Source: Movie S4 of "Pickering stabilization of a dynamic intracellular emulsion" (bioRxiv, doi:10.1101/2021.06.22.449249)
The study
P granules are membrane-less protein condensates of the C. elegans germline, with PGL proteins at their core. The authors combine purified proteins, live imaging and simulations to ask how the disordered proteins MEG-3 and MEG-4 affect the number, size and dynamics of these condensates.

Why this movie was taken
It follows individual condensates in a live one-cell zygote lacking meg-3 and meg-4, as the mutant counterpart of a wild-type movie. The zygote was imaged outside the uterus and expresses PGL-3::mCherry (white), which marks PGL-3 condensates. Single panel; each frame is a maximum projection through half the zygote's depth. Stacks were taken about every 5 s by the methods; the distinct frames in the file suggest about 6 s. The printed clock runs from 0 to 456 s, and the caption gives the span as pronuclear formation to pronuclear meeting. The first frame is labelled "Pronuclear Formation". Scale bar 5 µm. Which end is anterior is not stated for this movie; a related figure puts anterior on the left.

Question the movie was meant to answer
Without MEG-3 and MEG-4, how do individual PGL-3 condensates behave over this period in size, number and position, and does this differ between the two halves of the zygote?

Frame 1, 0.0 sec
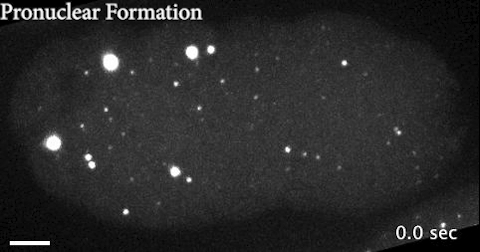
The one-cell C. elegans zygote carries maternal PGL-3 in two exchanging pools: a dilute cytoplasmic pool and dense, liquid-like condensates, the cores of P granules. In wild-type zygotes, PAR polarity sets up a MEX-5 gradient, high in the anterior. Anterior condensates then dissolve while posterior ones persist and grow, so P granules pass to the germline daughter. MEG-3 and MEG-4 normally form small clusters on the PGL surface, and other work suggests these stabilise many small granules and support their localisation. With both proteins missing, this movie tests whether PGL-3 droplets coarsen, and whether polarity still makes the two halves differ.

At pronuclear formation, PGL-3 still condenses without MEG-3/4, but into very unequal droplets. A few bright ones, the largest about 2.3 µm across (saturation may inflate this), coexist with many faint puncta and a diffuse haze. The large droplets all lie in one half, near a darker hollow in the haze that is probably the maternal pronucleus, which makes that half the anterior; the other half holds only small ones. Oocyte granules are known to dissolve incompletely in this mutant, leaving a few survivors in the zygote [PMC4296509], so the large droplets may be leftovers rather than new assembly. Posterior enrichment is not evident yet. Some droplets sit side by side, but may lie at different depths.

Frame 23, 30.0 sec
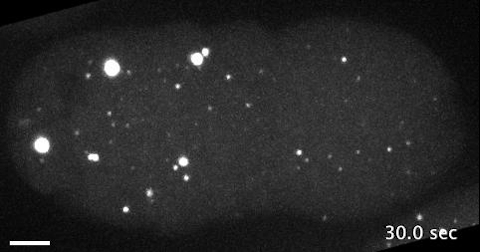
Over these 30 s the PGL-3 droplets mainly move and meet each other; the largest show no clear change in size. In the half with the large droplets, the two mid-sized neighbours near the pole swing around each other and draw together into one dumbbell outline. The big droplet and its companion on one flank close from about 2.3 to 1.4 µm between centres and now appear to touch. These could be the first steps of coalescence, but droplets at different depths would overlap the same way. Fusion would require each pair to round up into one larger droplet.

The droplets shift by up to 1–2 µm in different directions, one toward the pole and others inward, while a small one near the cortex barely moves. This is therefore not the whole zygote drifting; cytoplasmic streaming plus diffusion probably carries them. Faint puncta dim or brighten, but movement through the imaged depth could explain that as well as dissolution or growth. The two halves remain as unequal as before.

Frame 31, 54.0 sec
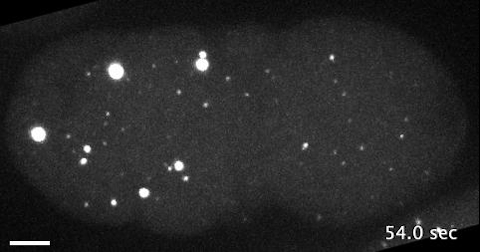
The PGL-3 droplets that seemed to be coalescing did not fuse, which revises my earlier reading. The dumbbell near the pole turns and, within about 12 s, parts into two round droplets roughly 1.5 µm apart. The flank pair overlaps more tightly, then returns to about 1.3 µm between centres, with both droplets still distinct. They probably passed at different depths, or touched without merging.

One mid-sized droplet near the cortex brightens sharply in the first 12 s, then stays steady; entry into the imaged half is likelier than such rapid growth. The largest droplets show no clear size change.

In the other half, a small droplet travels about 3.5 µm toward the large-droplet half while dimming, and another drifts the opposite way, so streaming probably carries them. The cortex is notched and bulging around the large droplets but smooth at the opposite end. In wild-type zygotes ruffling becomes confined to the anterior, supporting this as the anterior half. No posterior enrichment is visible yet.

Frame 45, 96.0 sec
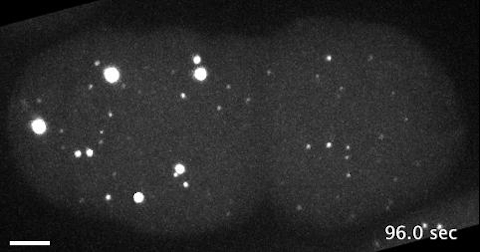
The mutant zygote's cortex is still polarising and reshaping, but its PGL-3 droplets neither coarsen measurably nor shift toward the putative posterior. The anterior ruffles smooth out and the indentations give way to one constriction near mid-length, probably the pseudocleavage furrow that wild-type actomyosin contractility produces at this stage. The cortical asymmetry therefore seems to form without MEG-3/4.

Close encounters again end without visible fusion. The mid-sized pair near the pole turns by almost a quarter, closes to about 1 µm at 78 s, then parts to 1.5 µm. The flank pair separates to about 1.8 µm, and a small satellite overlaps its larger neighbour, then reappears beside it. Separation at different depths, or slow coalescence on contact, could explain this.

In the other half, an elongated spot resolves into two droplets. The brighter travels almost 3 µm toward the posterior, while one nearer that pole drifts inward and dims. Streaming probably moves both; the dimming could be dissolution or loss from the imaged depth.

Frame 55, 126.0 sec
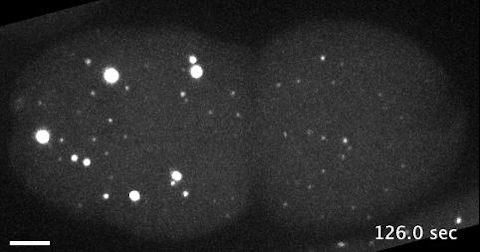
The zygote's contractile cortex tightens the pseudocleavage furrow and appears to be driving circulation in the cytoplasm. The furrow deepens, most clearly on the flank where it had been shallow, leaving two rounded lobes. In the putative posterior half, two central PGL-3 droplets move steadily about 2 µm toward the posterior pole, while several puncta farther from the axis travel about 2–3 µm toward the furrow. This resembles wild-type streaming, where the cortex flows anteriorly and the interior returns posteriorly. It supports the inferred orientation and suggests that streaming does not require MEG-3/4.

The flow does not carry the large droplets out of the anterior. The one near the pole moves about 1.4 µm along that end, and the biggest barely moves. None clearly grows or dissolves. The mid-sized pair parts to about 2 µm, then closes to 1.6 µm, and the flank pair reaches 1.5 µm, again without fusion. Some posterior puncta fade, through dissolution or movement in depth.

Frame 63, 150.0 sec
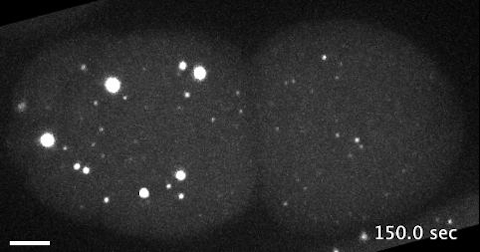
The PGL-3 droplets are still being carried and rearranged rather than coarsening. Three close associations sort themselves out as separate droplets: the flank pair opens from about 1.6 to 2.3 µm between centres, and the small satellite moves from about 1.1 to 2 µm from its larger neighbour. The mid-sized pair near the pole closes to about 1.2 µm but stays two distinct spots. Fusion in this mutant therefore seems rare on this timescale, though the projection hides whether these droplets ever touched.

Interior flow persists in the putative posterior half. A small central group moves together about 1.5–1.8 µm toward the posterior pole, while several peripheral puncta barely move, so the cortical return flow is less evident than before. The furrow remains. In the anterior half, large droplets drift about 0.5–1.2 µm, some inward and one along the flank toward the furrow, without crossing it or changing clearly in size. A few faint puncta fade, but the number visible in each half hardly changes, so movement in depth is likelier than net dissolution.

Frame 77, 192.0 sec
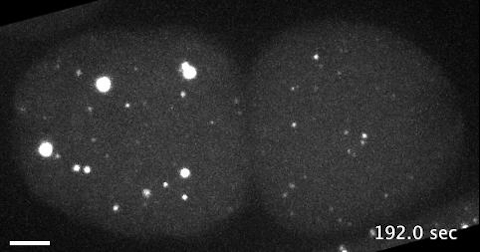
PGL-3 droplets keep meeting without clear coalescence. The mid-sized pair near the anterior pole gives the most telling case: it closes until only one spot is visible at 174 s, yet by 186 s it is again two round droplets, about 1.3 µm apart. Fused liquid would be unlikely to split so neatly, so they probably crossed at different depths. The flank pair near the furrow closes from 2.3 to about 0.9 µm and now overlaps, but is still lobed; fusion would require rounding up.

One large anterior droplet dims abruptly between 168 and 174 s and turns fuzzy while its neighbours stay bright. It is probably leaving the imaged half; dissolution that fast and that selective seems less likely.

Streaming continues weakly: two large flank droplets drift about 1.2 µm anteriorly, as does a peripheral posterior punctum by 1 µm, while the central posterior droplet moves 1 µm toward its pole. The furrow persists, and the other large droplets show no clear size change.

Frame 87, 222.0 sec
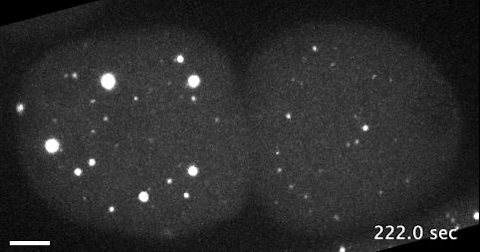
PGL-3 droplets are again separating after close encounters, and one apparent loss reverses. The large anterior droplet that had gone fuzzy brightens within 6–12 s to a compact, saturated spot and then holds steady while its neighbours barely change. Rapid dissolution followed by regrowth to a similar brightness is implausible, so this strongly favours movement out of the imaged depth and back. A spot at the anterior pole fades and returns similarly, so its appearance need not mean new condensation.

The flank pair opens from about 0.9 to 3.3 µm as two round droplets, so its overlap was not fusion. The mid-sized pair briefly closes to about 1 µm, then parts to 2.1 µm.

Posteriorward streaming looks weaker: the brightest central posterior droplet ends about 1 µm to the side, with almost no net progress toward its pole. Large anterior droplets drift about 0.5–1 µm toward the persistent furrow, but none crosses it or clearly shrinks; the posterior still holds only small droplets.

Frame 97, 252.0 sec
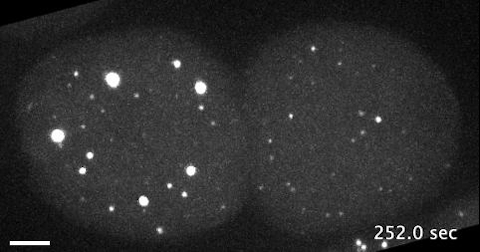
The zygote's cytoplasm keeps sorting PGL-3 droplets by transport, and posterior streaming resumes after its apparent lull. The brightest central posterior droplet advances about 1.6 µm toward its pole, unevenly and mostly early, and its faint neighbours follow by 0.6–0.8 µm. Two puncta nearer the furrow travel about 1.8 µm obliquely the other way, consistent with opposed currents. The posterior half now shows about 25 small puncta, up from about 20; these could be new condensates or ones carried into the imaged depth.

The large anterior droplet nearest the pole moves about 1.4 µm with a faint punctum close beside it, about 1.2 µm between centres. They may be in contact, or carried together at different depths, but no merging is seen. The mid-sized pair turns about 30° around each other, swinging out to about 2.8 µm before returning to 2.1 µm, and the flank pair parts further, to about 4.1 µm.

The spot at the anterior pole blurs and fades over 30 s while a smear at the flank cortex sharpens into a spot. Both probably changed depth, although dissolution or growth is possible. The large droplets keep their size, and all remain anterior.

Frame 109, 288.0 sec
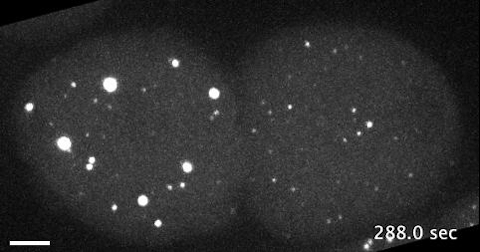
PGL-3 droplets still behave as passively carried bodies, and the interior posterior flow has now stopped or reversed. The brightest central posterior droplet ends about 1.3 µm back toward the furrow, with its neighbours shifted 0.4–1 µm the same way. Another posterior punctum moves about 1.8 µm toward the furrow. A pale hollow in the anterior haze, almost certainly the maternal pronucleus excluding PGL-3, begins to move toward the furrow, which supports the inferred orientation.

In the anterior half, the large flank droplet moves about 1.8 µm to the edge of the furrow, accompanied by small puncta, without crossing. The large droplet near the pole moves inward about 1.3 µm. Its faint companion drops out of view from about 264 to 282 s and a punctum reappears on the same side at 288 s, so the two are probably at varying depths rather than held together.

The mid-sized pair draws in from about 2.1 to 0.9 µm and now appears to touch, still as two lobes; its earlier separations argue against assuming fusion. The blurred spot at the anterior pole snaps into a compact, bright droplet between 282 and 288 s, supporting movement in depth over dissolution. Droplet sizes and the imbalance between halves are otherwise unchanged.

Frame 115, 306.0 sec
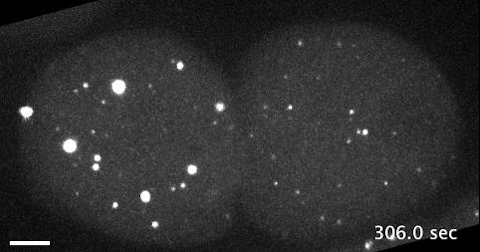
The droplets still move rather than coarsen, and the mid-sized pair again argues against fusion: it tightens from about 0.9 to 0.6 µm between centres in 6 s, then parts to about 1.15 µm with both droplets intact.

The faint companion of the large droplet near the pole disappears again by 300 s without visible swelling of its partner. It may have merged, become hidden or left the imaged depth; its earlier disappearance and return favour the last two.

The droplet beside the furrow travels about 1.8 µm along it toward the axis and abruptly dims and shrinks between 300 and 306 s, while the one at the anterior pole becomes larger and irregular. Both probably reflect movement in depth, possibly with overlap at the pole; dissolution or growth is less likely this quickly.

Several other large anterior droplets drift 0.6–1.1 µm, mostly toward the furrow. The brightest posterior droplet moves about 1.1 µm, mainly sideways, approaching a neighbour from about 1.8 to 0.8 µm. Posteriorward flow has not clearly resumed there.

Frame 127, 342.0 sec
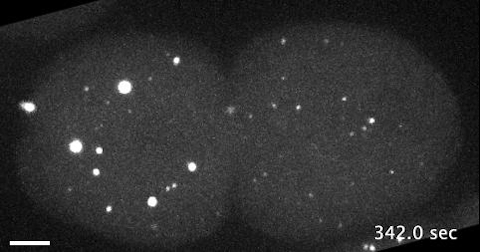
The mutant zygote's opposed currents partly resume, and the droplets are again transported without coalescing. Along the posterior flank, two peripheral puncta travel about 2 µm anteriorly, while interior droplets near the furrow and the brightest central one move about 1 µm toward the posterior pole, mostly after 324 s. This fits cortical flow with an interior return. The brightest droplet almost merges in outline with its small neighbour at 318 s, then separates to about 1.3 µm, so that approach was not fusion either.

The mid-sized anterior pair opens from about 1.15 to 2.7 µm, mostly within 12 s, with both droplets intact. The droplet at the furrow drifts about 1.4 µm into the furrow plane as a widening, faint blur, and another on the flank dims from 324 s into a smear. Widening fits defocus better than shrinkage. Several large anterior droplets drift 0.7–1.1 µm toward the furrow. The largest look slightly smaller, one going from about 2.0 to 1.9 µm, and visible posterior puncta fall from about 26 to 21: a slight decline, not coarsening. No other large droplet reaches the furrow, so the imbalance between halves remains.

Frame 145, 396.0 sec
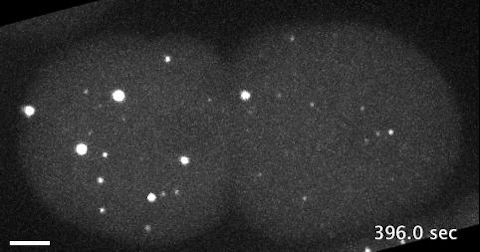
PGL-3 now leaves the condensates throughout the mutant zygote, while one large droplet passes from the anterior into the posterior half. The two largest anterior droplets shrink from about 1.9 to 1.7 and 1.6 µm, the mid-sized pair dims by about a third, and small puncta become fewer in both halves, from about 21 to 14 in the posterior. The small spots do not broaden, so defocus does not explain this, and the series was corrected for bleaching while the haze does not dim. Slow dissolution into the dilute pool is therefore likeliest. Nothing grows at the expense of the losses, so this is not coarsening.

The crossing droplet brightens from a blur in the furrow plane into a compact body, mostly between 348 and 378 s, while moving about 2.6 µm to the posterior side. This looks like transport and return to focus, not new condensation. The pale maternal pronucleus travels about 4 µm toward the furrow, and the furrow becomes shallower than at its deepest.

Interior streaming is strong: the brightest posterior droplet, itself fading, advances about 2.8 µm toward its pole, and its neighbours about 2–2.5 µm. The mid-sized pair parts to about 3.3 µm without fusing.

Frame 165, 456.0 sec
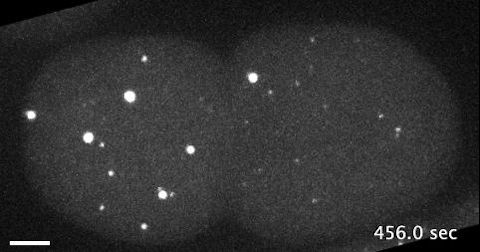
By the end of the movie, the caption's pronuclear meeting, the mutant zygote still has most of its large PGL-3 droplets in the putative anterior half, with no clear fusion. The two largest shrink only slightly further, to about 1.6 and 1.5 µm. They drift about 1.4–1.7 µm, mostly toward the furrow or inward. The mid-sized pair parts to about 3.7 µm, and one member comes within 1.9 µm of a large droplet but stays separate. The crossed droplet stays posterior, keeps its size and moves about 2.4 µm, mainly toward the flank. The pale maternal pronucleus reaches the furrow by about 430 s.

Interior flow carries the brightest small posterior droplet about 1.7 µm toward its pole by 426 s, then back about 0.8 µm, while others advance 1.4–2.4 µm. One flank punctum also moves posteriorly, so a simple cortical-return loop does not explain everything.

Slow, partial loss of anterior droplets contrasts with the wild-type zygote filmed the same way, where almost all anterior condensates are gone by about 290 s and posterior ones keep growing. PAR output was not measured, but the furrow and pronuclear migration look normal, so without MEG-3/4 the condensates probably respond poorly to polarity.

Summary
PGL-3 still condenses without MEG-3/4, but into few, very unequal droplets. At 0 s, large ones up to about 2.3 µm across lie only in the anterior half, among faint puncta and a dilute pool. The cortex stays active: ruffles give way to a pseudocleavage furrow by 96 s, deepest near 190 s and then slowly relaxing. The maternal pronucleus, a hollow in the haze, moves from the anterior from about 260 s and reaches the furrow by about 430 s. Opposed currents appear by 126 s, weaken or reverse at 252–306 s, and return by 342–396 s; with diffusion, they carry the droplets. Pairs repeatedly approach and part, including one that looks like a single spot at 174 s but two by 186 s, so no fusion was confirmed. Several droplets vanish and return, best explained by movement in depth. One large droplet crosses the furrow between 342 and 396 s. Condensed PGL-3 is roughly steady until about 290 s, then falls by about 40% across the zygote, mostly by 384 s.

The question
The two halves differ in what they start with more than in what happens to them. Large droplets are anterior throughout, except the crossed one. They shrink slowly at first, then faster: the largest measures 2.3, 2.0 and 1.6 µm at 0, 306 and 456 s. Posterior droplets stay small. Visible puncta there rise from about 15 before 160 s to 26 at 300–312 s, then fall back to about 14 by 360 s, so any assembly is transient; movement in depth may contribute. Puncta also decline in the anterior over the same late period. In the wild-type counterpart, anterior condensates are almost gone by about 290 s while posterior condensed signal roughly triples. Without MEG-3/4, neither rapid anterior loss nor lasting posterior growth is seen. Coarsening is not seen either: no droplet clearly gains as others lose. Saturation and half-depth sampling limit these numbers, and this is one zygote of each genotype.

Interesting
1. Large droplets are already confined to one half at 0 s. They are probably undissolved oocyte granules, since a few are known to persist in this mutant [PMC4296509]; why they sit anteriorly is unknown. Imaging many mutants from ovulation would test both points.

2. The furrow shifts about 5 µm toward the anterior between 96 and 456 s while the poles barely move, which helped the large droplet change halves. The wild-type furrow shifts about 6 µm the same way, so this is probably normal expansion of the posterior domain and does not need MEG-3/4. The wild-type furrow has almost gone by about 400 s whereas this one persists; more zygotes would show whether that matters.

3. The late decline strikes large and small droplets in both halves together, as the maternal pronucleus migrates. Bleaching is an unlikely cause, because the series was bleach-corrected, the haze does not dim, and wild-type condensates keep growing under the same imaging. PGL-3 probably returns to the dilute pool, perhaps through a cell-cycle change in solubility; my confidence is moderate. Full-volume, unsaturated imaging would test it.

